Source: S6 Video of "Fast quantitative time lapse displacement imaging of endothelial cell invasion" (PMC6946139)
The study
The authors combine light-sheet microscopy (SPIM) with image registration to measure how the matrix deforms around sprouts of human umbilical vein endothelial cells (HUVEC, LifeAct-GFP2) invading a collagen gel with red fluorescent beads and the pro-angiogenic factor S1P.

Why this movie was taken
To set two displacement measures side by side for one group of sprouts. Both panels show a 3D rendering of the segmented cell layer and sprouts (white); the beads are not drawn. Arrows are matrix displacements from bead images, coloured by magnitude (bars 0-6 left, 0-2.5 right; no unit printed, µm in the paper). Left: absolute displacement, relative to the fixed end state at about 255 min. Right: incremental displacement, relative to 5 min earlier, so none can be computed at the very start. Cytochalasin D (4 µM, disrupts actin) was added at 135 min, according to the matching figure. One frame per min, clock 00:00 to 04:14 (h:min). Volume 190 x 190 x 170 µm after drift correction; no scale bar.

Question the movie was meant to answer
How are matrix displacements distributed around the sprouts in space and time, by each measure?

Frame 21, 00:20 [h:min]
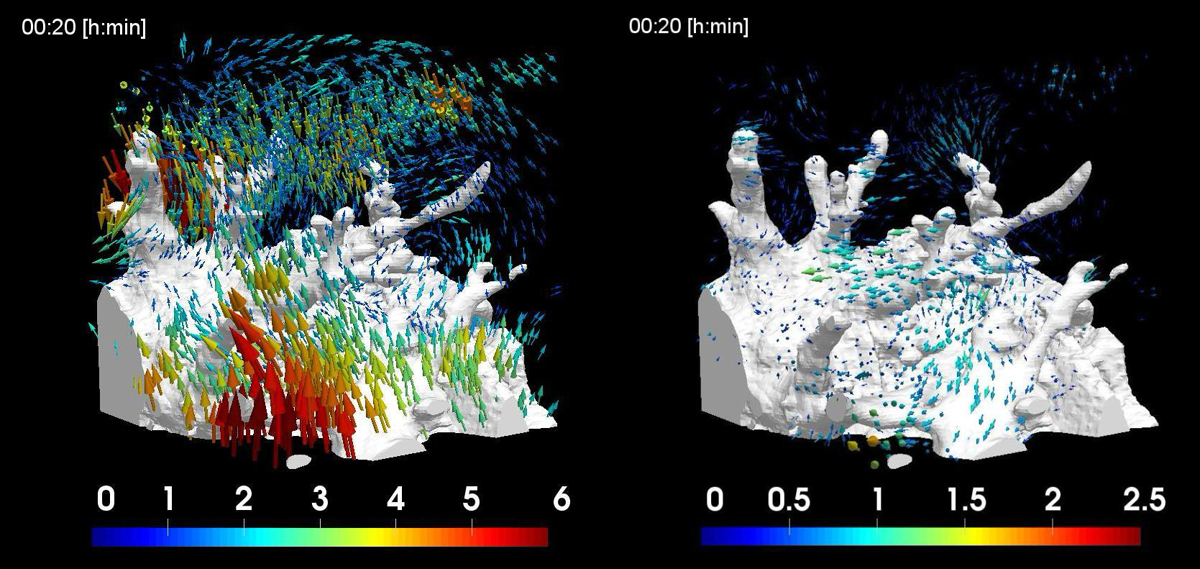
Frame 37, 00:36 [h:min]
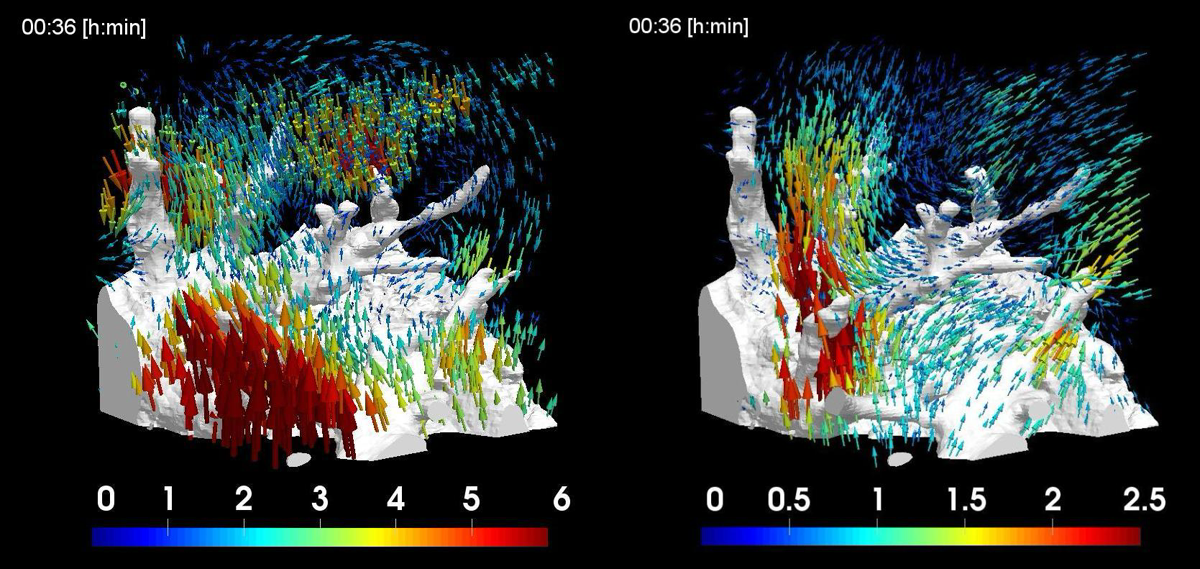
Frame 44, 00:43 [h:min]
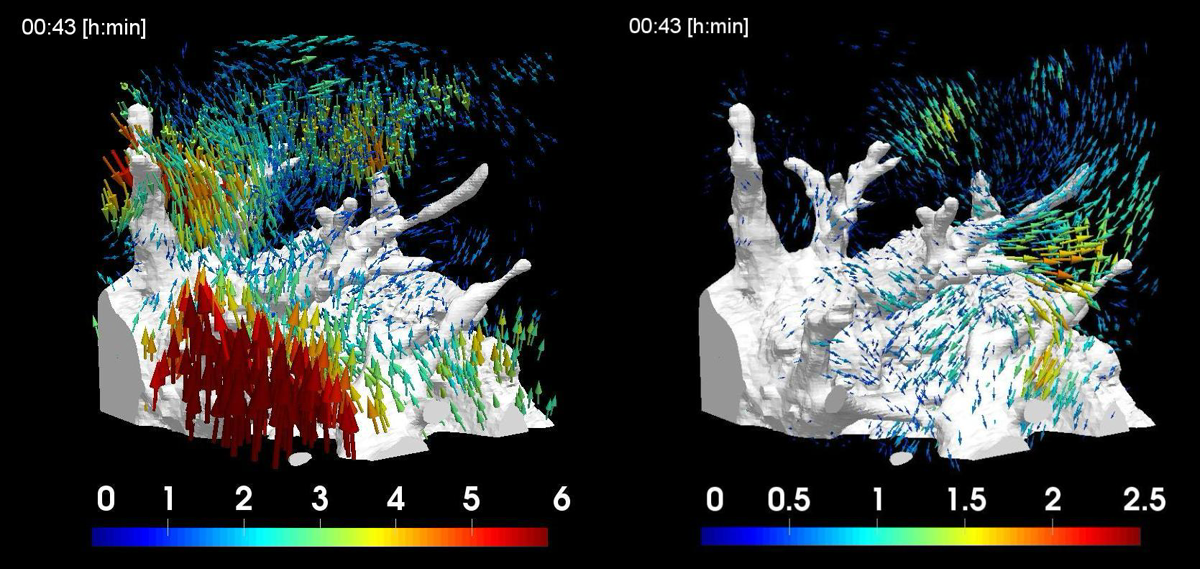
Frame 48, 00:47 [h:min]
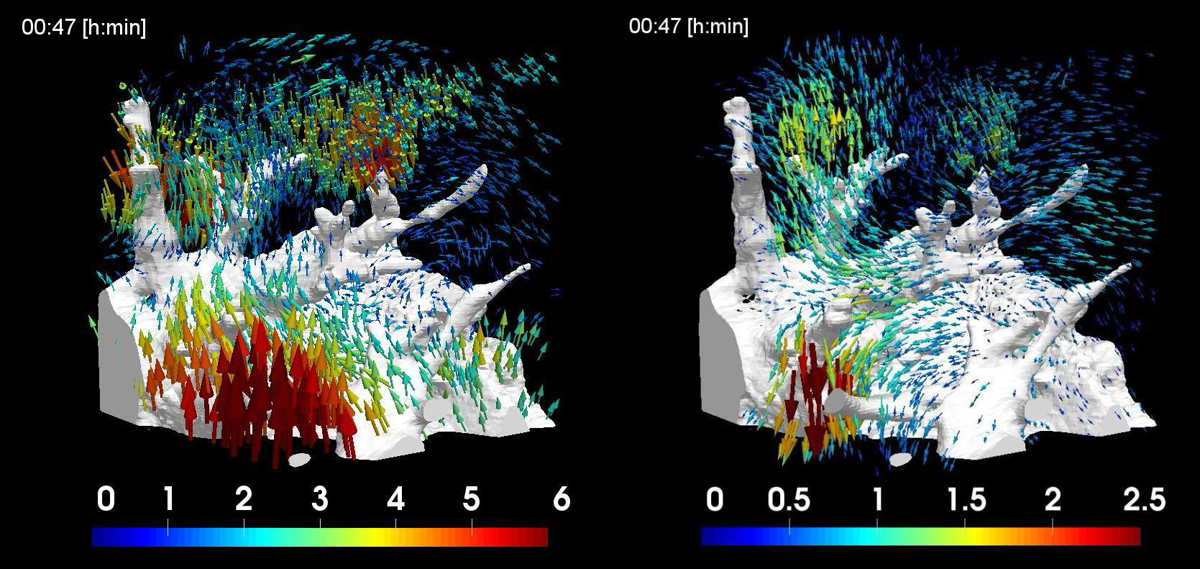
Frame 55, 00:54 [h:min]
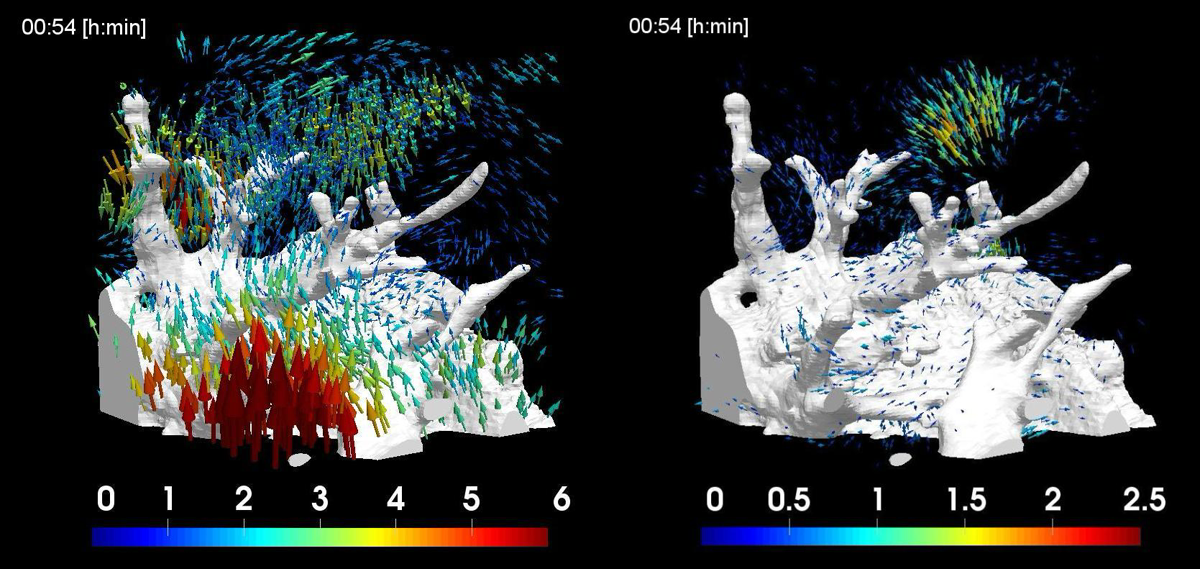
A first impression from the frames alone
The central sprout loads the gel slowly and unloads it abruptly, more than once. Seen: offsets build to 5-6 µm by 00:36, partly recoil by 00:43, return by 00:47, fall at 00:50-00:52, rebuild from about 01:19 to 02:00 and fall at 02:02-02:05. Later loading is far slower than the first reload, yet the peaks are similar. Inference: a fairly constant slip threshold with variable loading rate would fit a clutch-like adhesion system. Few cycles were recorded, and the end state limits absolute values.

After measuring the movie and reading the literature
Two neighbouring sprout tips pull, then let go
In one recording, the gel in front of the central sprouts springs back twice within about 5-9 minutes, but the two releases lie over different protrusions and gel elsewhere loads as fast as it unloads, so one tip slipping at a fixed load is not shown.

Endothelial sprouts pull on the collagen in front of their tips. The first reader proposed that the central tip loads the gel slowly and lets go abruptly, repeatedly, at about the same load, like a slipping clutch. The decisive test, adhesion or myosin imaging, cannot be run here, and three tests that could be run went against the proposal.

What is seen: of three falls near the central sprouts, two are unloadings not shared by far right gel. Over 00:48-00:53 the mean offset above sprout iii falls 1.58 µm, and over 02:00-02:06 the offset above sprout v falls 1.04 µm, while far right gel changes by 0.02 µm each time. The incremental arrows reverse outward, which the authors' scheme reads as 'pulling less'.

First, it is not one tip. The drops are centred about 47 pixels apart, over different protrusions. Sprout iii shortens from 00:30 to about 01:10 and is a stub by the second cycle. Second, loading is not slower than unloading as a rule: across 75 gel blocks, 48 falls and 45 rises exceed 0.8 µm in 6 min, with nearly mirror-image extremes. Only the last central build-up is clearly slow. Third, the releases are not isolated: large drops at the front-left sprouts accompany both, so coupling between sprouts may contribute. The fall at 00:36-00:43 and its return are shared with distant gel; drift correction, which chains frame-to-frame shifts, may add to it. Equal peaks cannot be judged because colour clips near 5.25.

Repeats are poor. S3 and S4 re-render the same recording. Neither S7 nor S9 shows a completed release in the stills viewed; S9 ends with an unfinished outward reversal after a contractile retraction. Cytochalasin is not the cause: both releases precede it, and it diffuses over about an hour.

The paper plots unsigned activity for iii and v and describes non-synchronous, non-continuous pulling, without a signed release trace that I found. The behaviour is known: endothelial tip cells in gel alternate 'pull' and 'release', usually with retraction and perhaps bond breakage, imaged every 15-20 min. What remains new is the one-minute timing of two releases in one sample.

Best reading (inferred): two neighbouring protrusions pull and then let go, one while withdrawing. Whether bonds break, contractility falls or neighbours trigger it is untested. A constant slip threshold is not supported.

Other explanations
1. Constant-threshold clutch slip at one tip. For: drops faster than the last build-up. Against: different protrusions, 48 falls versus 45 rises, fast reload, clipped peaks, two clear events. About 0.04.
2. Drift or common-mode registration error. For: jumps at 00:15 and 02:15, correlated 1-min changes, chained frame-to-frame shifts in Methods. Against for the releases: far right gel flat. About 0.5 as a contributor to the 00:36-00:47 dip and reload, about 0.05 for the releases.
3. Mechanical coupling to the front-left sprouts vii/viii. For: their drops coincide with both releases, S8 Fig peaks near 40 and 50 min. Against: the central drops are centred over iii and v. About 0.3 as a trigger or contributor.
4. Declining contractility without adhesion failure. Not excluded; about 0.4 as the cause. Cytochalasin D cannot explain it: both releases precede its addition at 135 min, and diffusion takes about 60 min.

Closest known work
PMC4763258 (opened), nearest: endothelial tip cells in gel with beads show 'pull' and 'release'; release usually goes with lamellipodium retraction and may reflect broken cell-matrix bonds. Same: behaviour, sign, link to retraction. Differs: images 15-20 min apart. Left as new: only the 1-min timing of two releases.
PMC6414652 (opened): fibroblasts stretch fibres, then adhesion failure gives sudden recoil with paxillin left behind. Differs: cell rear, synthetic fibres, translocation.
PMC5458120 (not opened, listing): motor-clutch framework only.
PMC6946139: the source, opened.

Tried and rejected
Constant peak load: untestable, colour clips. Three cycles at one tip: rejected by location and shared dip. General slow-load/fast-release asymmetry: rejected, 48 falls versus 45 rises. Whole-field shift as cause of the two releases: rejected by flat far right gel. Fully isolated releases: rejected, front-left drops coincide. My earlier '0 of 2' for S7 and S9 is narrowed: S9 has an unfinished reversal. Load hand-over from iii to v: dropped, about 30 min apart and untested. The load-and-fail search returned mostly engineering papers, so absence from print is not claimed.

